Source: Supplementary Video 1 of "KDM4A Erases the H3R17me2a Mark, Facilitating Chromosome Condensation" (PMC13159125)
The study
The authors work mainly in cultured 10T1/2 cells (normal mouse embryonic fibroblasts) and ask how histone marks, including the H3R17me2a mark made by the arginine methyltransferase CARM1, are regulated in mitosis and relate to chromosome condensation.

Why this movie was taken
It compares cell division with and without CARM1 activity. All cells stably express GFP-H2B, a green-tagged histone that labels chromatin. Left panel: control. Right panel: TP-064, a CARM1 inhibitor; the figure legend gives 72 h of inhibitor treatment before filming. Cells were kept at 37 °C on a widefield Axiovert 200M microscope; the methods state one image every 3 min for 5 h. No clock or scale bar is visible in the frames supplied, and the frame count does not clearly match that timing. The right panel is black in the last frame, perhaps because its recording is shorter.

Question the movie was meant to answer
Does inhibiting CARM1 change how cells go through mitosis, including how long it takes?

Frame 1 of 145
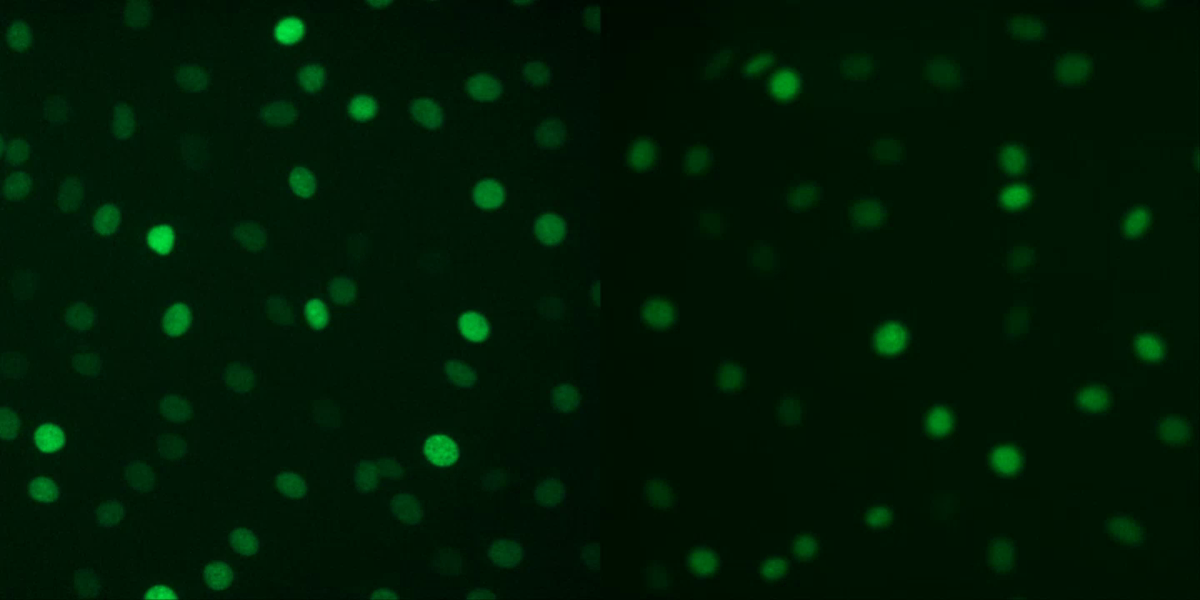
These mouse fibroblasts carry GFP-H2B in their nucleosomes, so the signal shows where their chromatin is and how tightly it is packed, while cytoplasm, spindle and membrane stay unseen. In a normal division, chromatin condenses in prophase, the nuclear envelope breaks down, chromosomes align at a metaphase plate, and sister chromatids separate into two daughter nuclei. CARM1 deposits H3R17me2a, best known from other work as a mark of active transcription. The inhibited cells have had 72 h without normal CARM1 activity, long enough for the mark to be diluted or lost, though GFP-H2B cannot report that. The test is whether they still condense, align and segregate chromosomes on schedule.

At the start, nearly all cells in both populations are in interphase: their nuclei are smooth-edged ovals, with no clear metaphase plate or separating anaphase pair. Brightness varies greatly between neighbours, probably mostly because cells express different amounts of GFP-H2B. Some bright control nuclei look speckled, which could be the clustered pericentromeric heterochromatin typical of mouse cells or early condensation. The inhibited nuclei are softer in focus, so their smoother chromatin is not evidence of a drug effect. They are also sparser, but one field cannot show slower proliferation.

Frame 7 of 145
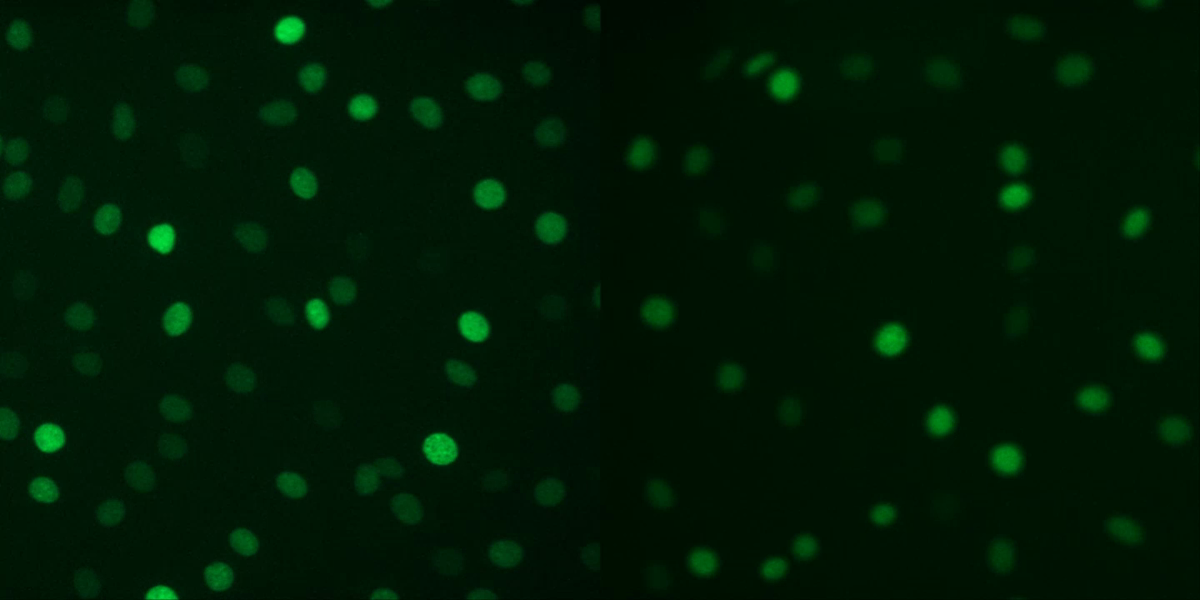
No cell in either population entered visible mitosis over these six frame steps. Each nucleus kept its smooth outline and roughly its brightness, with no envelope breakdown, metaphase plate or separating chromatin. That is expected, because fibroblasts spend most of their cycle in interphase and mitosis typically lasts under an hour or so, making only a few cells likely to divide in a short window. Nuclei shifted only slightly, probably as the cells crawled or their cytoskeleton repositioned them.

The cell to follow is the control with the large, bright, speckled nucleus. Its chromatin stays mottled inside an intact oval, perhaps slightly coarser by the end, though the difference is close to the frame-to-frame variation. Its size and texture would suit late G2 or early prophase, when replicated chromatin begins to condense, but clustered heterochromatin in an interphase nucleus would look similar. Nothing yet bears on whether CARM1 inhibition alters mitotic timing.

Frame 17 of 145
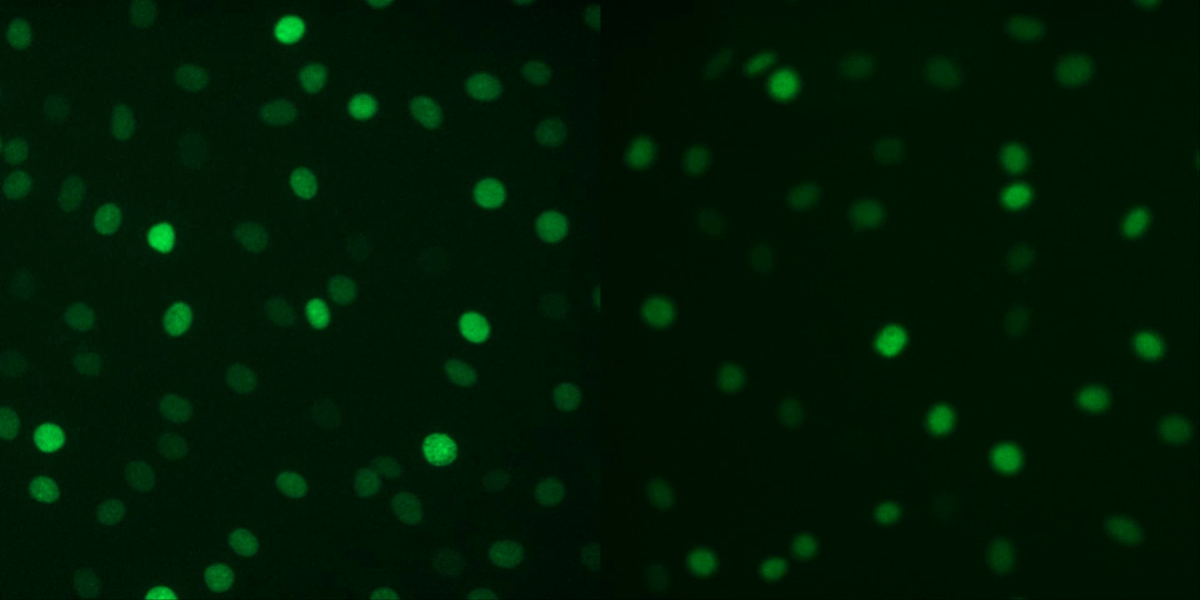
Chromatin is probably condensing for mitosis in one cell of each population. The large control nucleus followed earlier has become more uneven, with coarser bright patches inside an oval that still holds its size, which strengthens the prophase reading, though clustered heterochromatin still contributes to its speckling. In the inhibited population, the brightest central nucleus was nearly smooth at first. At frame 13 it becomes faintly mottled, about 9% brighter and about 5% smaller in outline, then holds that state through frame 17. Its rim stays smooth. Neighbouring nuclei stayed equally soft, so refocusing is an unlikely cause.

In other cells, rising cyclin B–CDK1 activity and condensin II compact chromosomes inside the still-closed nucleus, often against the envelope, which would produce such clumping. Both chromatin masses still fill an oval area, with no metaphase plate, so envelope breakdown is not evident. If this is prophase, 72 h of TP-064 does not prevent this cell from beginning condensation. Its speed cannot yet be compared, because the control was already speckled at the start. The other cells remain in interphase.

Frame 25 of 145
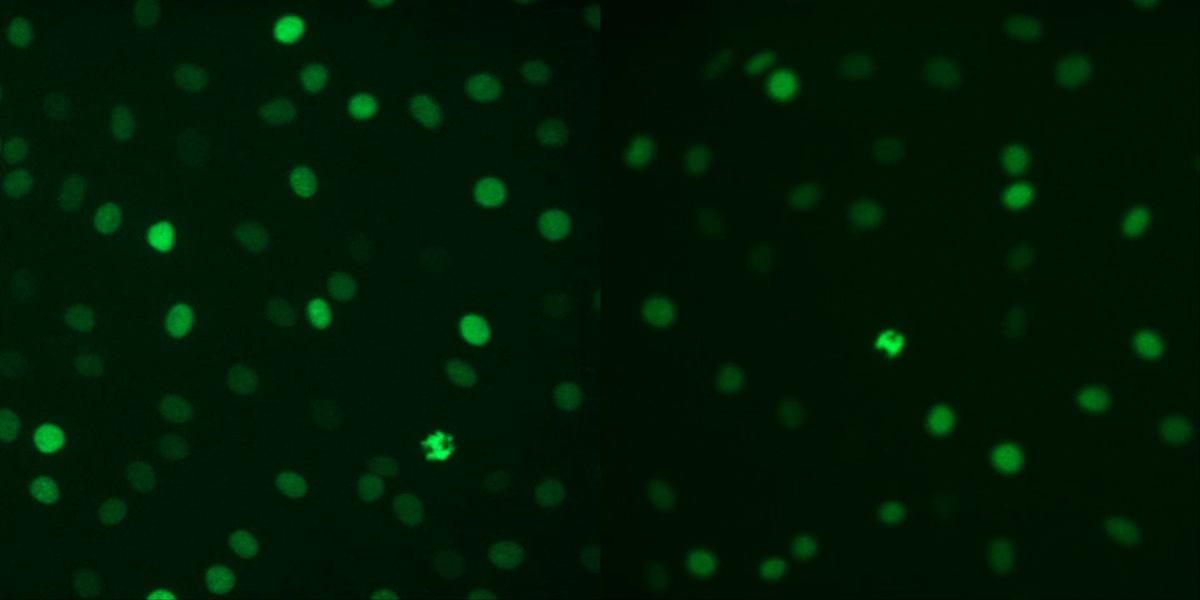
Both marked cells have entered prometaphase, which confirms the earlier prophase reading. Between frames 17 and 20 each lost the smooth oval limit of its nucleus, and the chromatin became a brighter, ragged cluster. The nuclear envelope has therefore probably broken down in both, though it is unlabelled. The packing of GFP-H2B into less space explains the brightening.

In the control, chromosome arms protrude around a cluster that changes little until frame 24, then thins and opens into gaps by frame 25. The inhibited cell's chromatin is a deeply notched mass by frame 20, and it tightens and opens a gap of its own by frame 25. Spindle microtubules are probably capturing kinetochores and pulling chromosomes inward, but neither cell has a metaphase plate.

So this cell condensed its chromosomes and passed envelope breakdown despite TP-064, at about the same frame as the control. Its cluster is smaller mainly because its nucleus was smaller to begin with: in both cells the area the chromatin covers has fallen by roughly a quarter. Projected area therefore gives no sign of stronger compaction under TP-064. The useful comparison now is time from here to anaphase.

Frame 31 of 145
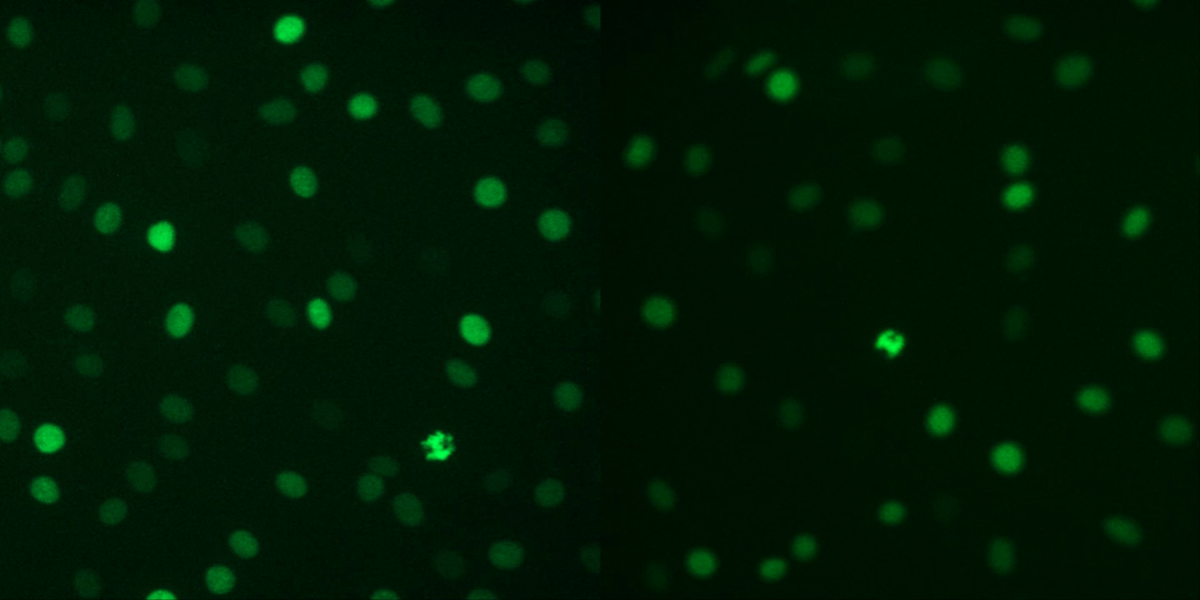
Both marked cells stay in prometaphase, with no metaphase plate and no anaphase. The control's chromosomes remain an open, ragged cluster with gaps and protruding arms. The inhibited cell's chromatin keeps its compact, notched form, changing little beyond flicker. All other nuclei remain in interphase.

In other cells, unattached kinetochores generate a checkpoint signal that restrains APC/C–Cdc20. This preserves securin and cyclin B, so sister chromatids stay joined until every chromosome is attached. That probably explains why neither cell has divided, although kinetochores and spindle are unlabelled.

The near stillness is surprising, because prometaphase chromosomes normally shift noticeably within minutes. Since it affects both cells at once, closely spaced or repeated frames are a likelier cause than a shared arrest, and frame counts may not convert directly to minutes. The stall in the inhibited cell therefore cannot be attributed to TP-064, and neither cell is yet ahead.

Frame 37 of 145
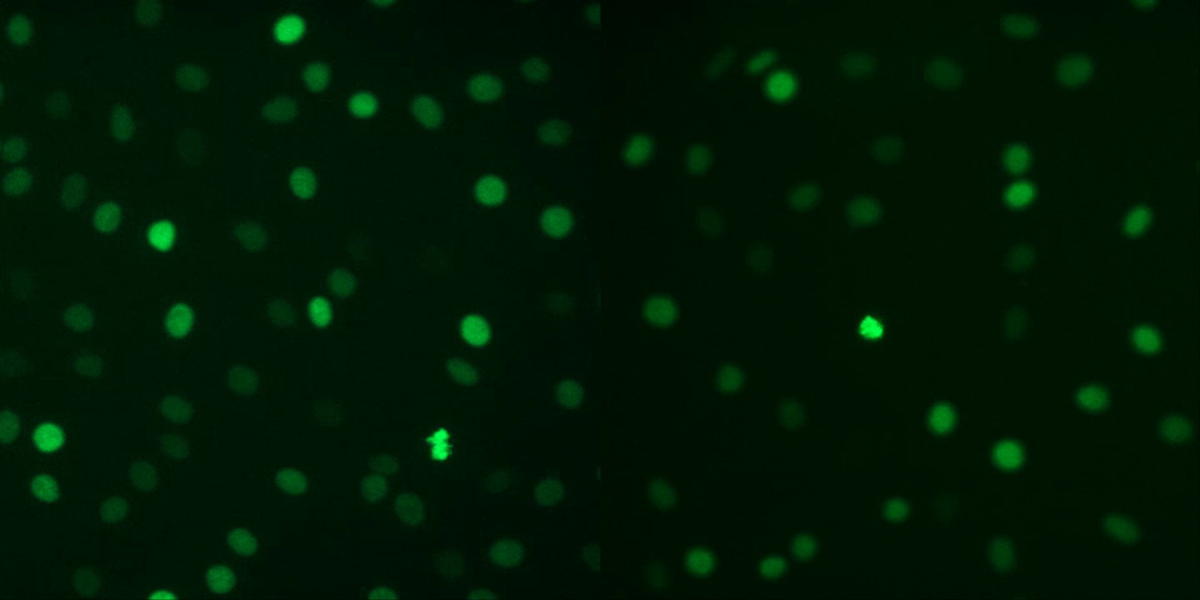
Both marked cells are gathering their chromosomes, but neither has entered anaphase. The control's open cluster narrows by frame 37 into a brighter, elongated mass with arms still projecting, probably the start of a metaphase plate. The inhibited cell's chromatin tightens into two joined lobes at frame 32, then one compact, lumpy mass at frame 37. That return to a single mass argues against sister separation, and a plate seen obliquely or from its pole remains possible.

Congression in other cells depends on kinetochore–microtubule attachments, with motors such as CENP-E and chromokinesins moving chromosomes toward the spindle equator. The inhibited cell's chromatin also shifts relative to its neighbours, perhaps as the spindle or rounded cell moves.

Change comes mainly at frames 32 and 37, with near stillness between, supporting the earlier suspicion that images are repeated. Few real time points have therefore passed, and TP-064 has not visibly blocked chromosome gathering or delayed this cell relative to the control.

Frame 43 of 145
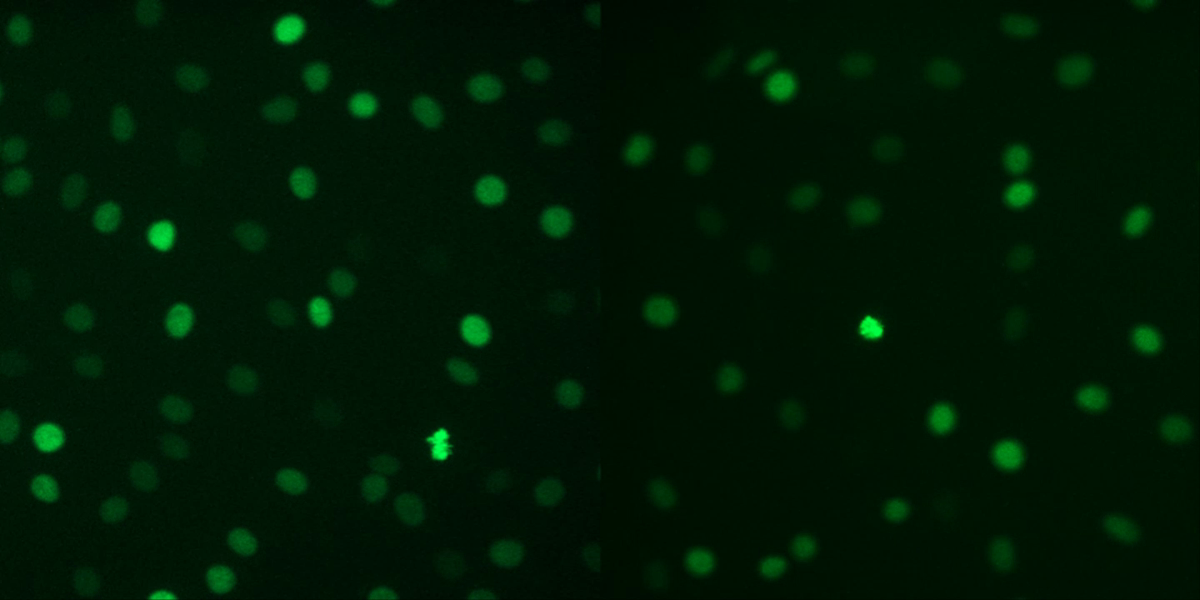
Neither marked cell progressed visibly. The control still has a narrow, bright chromosome mass with arms projecting from its sides, so it is probably in late prometaphase with its plate incompletely formed. The CARM1-inhibited cell keeps one compact, lumpy mass, and neither cell shows sister separation. Every other nucleus remains in interphase.

Even the control's projecting arms hold their shape from frame 37 to 43, whereas chromosomes in living prometaphase cells normally jostle continually. This again favours repeated images over a biological pause. The earlier changes, near frames 18–20, 25, 32 and 37, suggest roughly six video frames per acquired image. If images are 3 min apart, only about 10 to 12 min have passed since envelope breakdown, well within a normal prometaphase. That conversion is a guess, but it means this stillness shows neither checkpoint arrest nor a TP-064 effect, and the two cells remain closely matched.

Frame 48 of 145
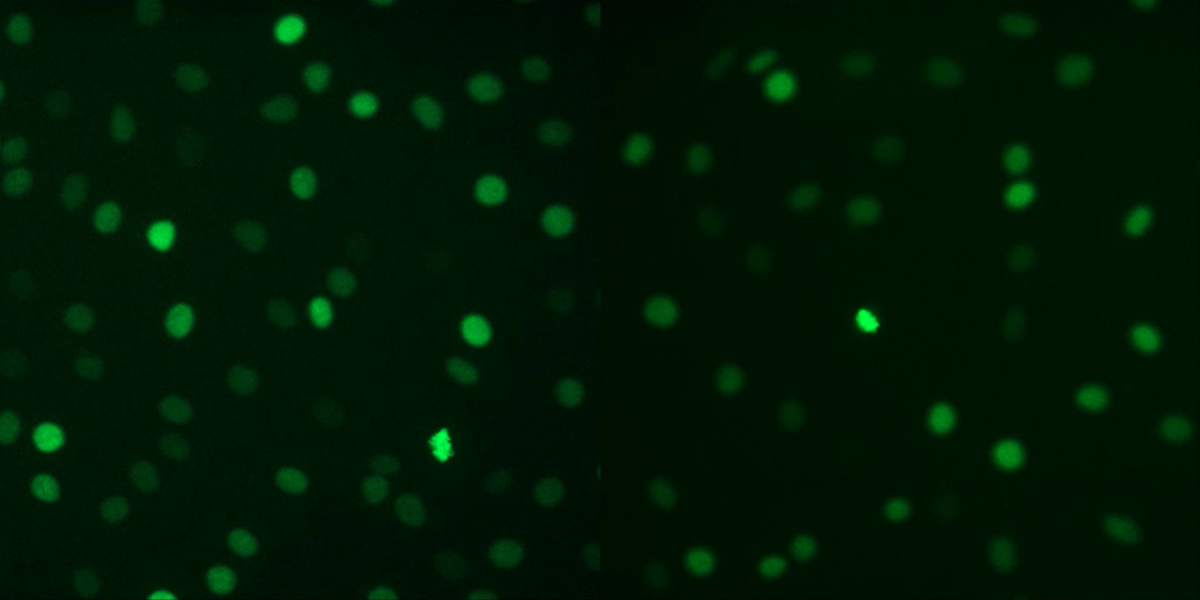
Both marked cells are drawing their chromosomes closer to a metaphase plate, and neither has begun anaphase. In the CARM1-inhibited cell, the lumpy, rounded mass narrows at frame 44 into a compact, slanted bar and shifts relative to its neighbours, which remain in interphase. This could be a plate forming or the spindle rotating so that an existing plate turns edge-on; GFP-H2B alone cannot separate these. The control's projecting arms are mostly drawn in at the same step, leaving an elongated but still ragged mass, so some chromosomes may not be fully aligned.

In other cells, sister kinetochores attached to opposite poles hold chromosomes at the equator under balanced tension, and the checkpoint falls silent once all are attached.

Both cells then barely change through frame 48, again fitting about six video frames per acquired image. The inhibited cell's plate looks tidier, but softer focus could hide stray arms. TP-064 has not visibly prevented chromosome gathering here; anaphase timing remains the test.

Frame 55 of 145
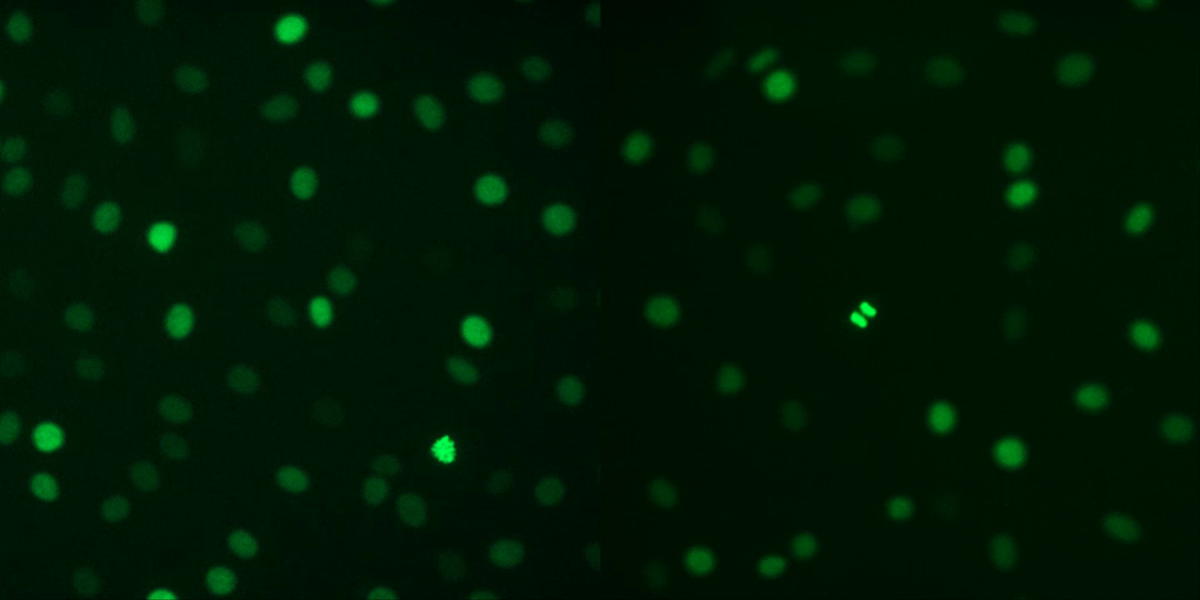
The CARM1-inhibited cell has entered anaphase, while the control is still in prometaphase or early metaphase. The inhibited cell's slanted bar narrows and tidies at frame 49 and holds to frame 54. By frame 55 it has split into two parallel bars, moving apart at right angles to the old plate, which confirms that the bar was a metaphase plate seen edge-on. In other cells, APC/C–Cdc20 destroys securin and cyclin B, freeing separase to cut cohesin. The two bars lie close and evenly spaced, with no bridge or lagging chromosome evident.

The control's elongated mass becomes shorter, slightly broader and a little smaller overall, with arms still projecting. Its chromosomes are probably still gathering while a half-formed plate tilts toward a face-on view; one focal plane cannot separate the two.

Both cells lost their nuclear outline at the same acquired image, near frame 19, so the inhibited cell reached anaphase first, six images later, or 18 min if images are 3 min apart. TP-064 did not block segregation here, but one pair cannot show that it speeds mitosis.

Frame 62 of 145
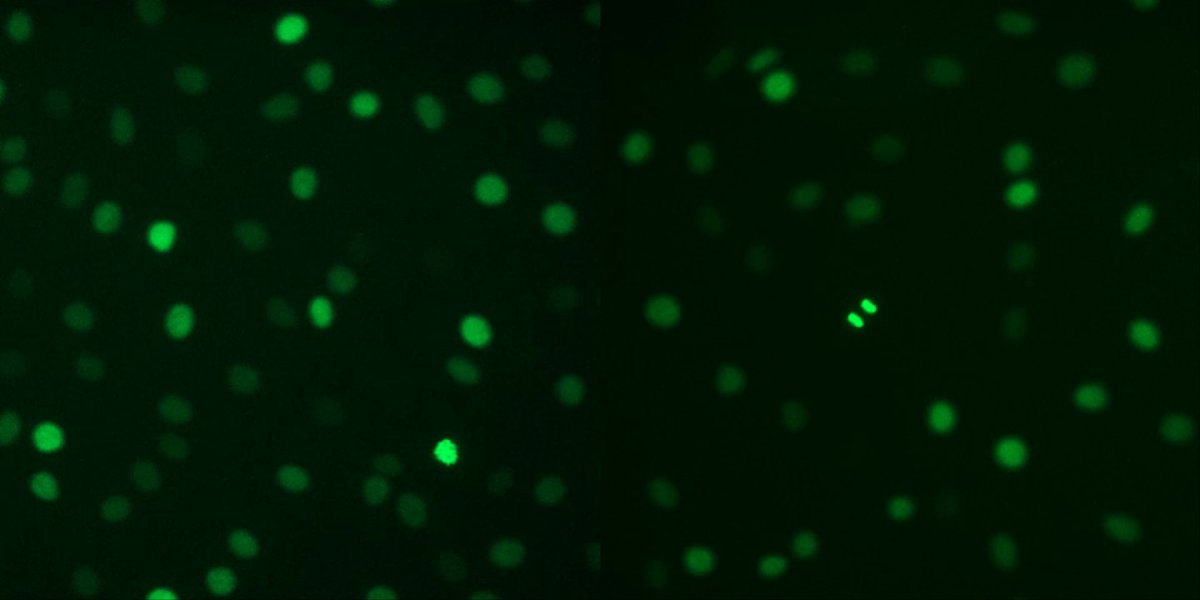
The CARM1-inhibited cell is now in mid-anaphase, while the control has still not separated its sisters. The two chromosome sets in the inhibited cell hold their spacing through frame 61. By frame 62 their centres lie about 40% farther apart, and each set is slightly shorter along the old plate. In other cells, kinetochore fibres shorten to draw chromatids poleward (anaphase A) and the spindle then elongates (anaphase B), while anaphase chromatin compacts further. With the poles unlabelled, these two movements cannot be told apart here. The sets separate evenly, and the space between them clears completely, with no bridge or laggard, so TP-064 has not grossly impaired segregation in this cell.

The control's chromosomes draw into a rounder, brighter, more compact mass at the same step, with shorter projections. They are probably still congressing, or forming a plate seen obliquely, while the checkpoint delays anaphase. The inhibited cell's lead is now at least seven frames, probably only one or two acquired images, still within plausible cell-to-cell variation.

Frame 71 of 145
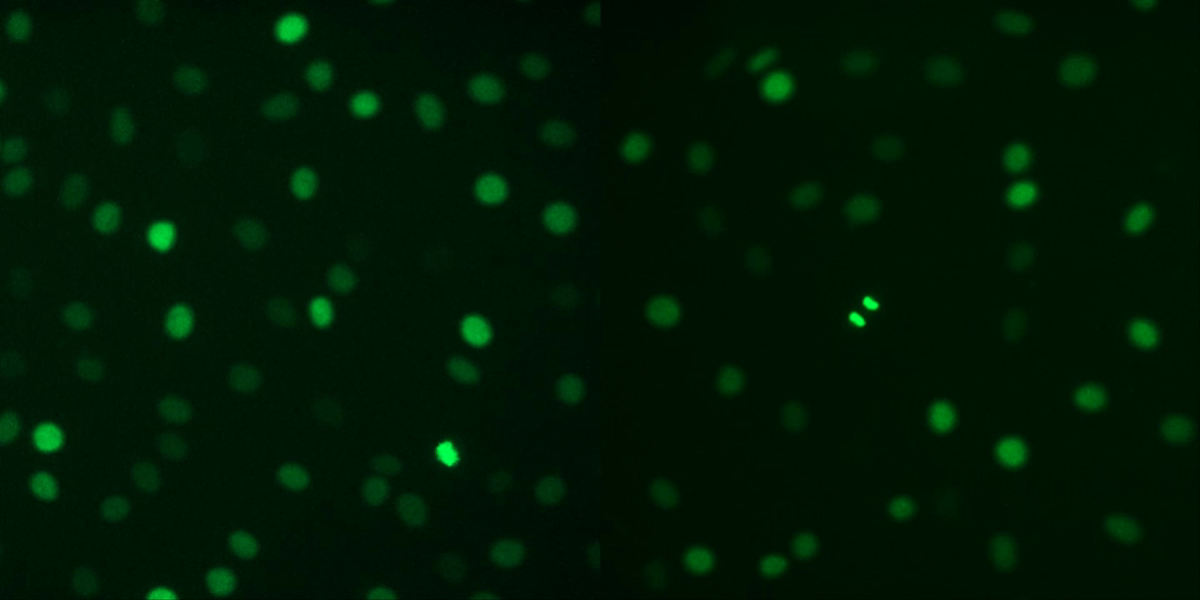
The control cell is still assembling its metaphase plate, while the CARM1-inhibited cell's separating chromosomes slow down. Between frames 65 and 67 the control's rounded, lumpy cluster narrows into a brighter, blockier slanted mass, with most arms drawn in. Its chromosomes are probably aligning, or the spindle is turning the plate toward edge-on. The edges remain notched and the sisters have not separated, so a few chromosomes may still be unattached or off the equator, keeping the checkpoint active.

At the same step the inhibited cell's two chromosome sets move only about 10% farther apart, against about 40% at the step before. They stay bright and compact, so nuclear reassembly and decondensation are not yet evident. The slower step could mark the end of fast poleward movement before further spindle elongation, or simply variation between two images; the spindle is unlabelled, so the two cannot be told apart.

The inhibited cell's lead has grown to about 17 frames, more than two acquired images. That fits faster progress to anaphase under TP-064, but one slow-aligning control cell would give the same result.

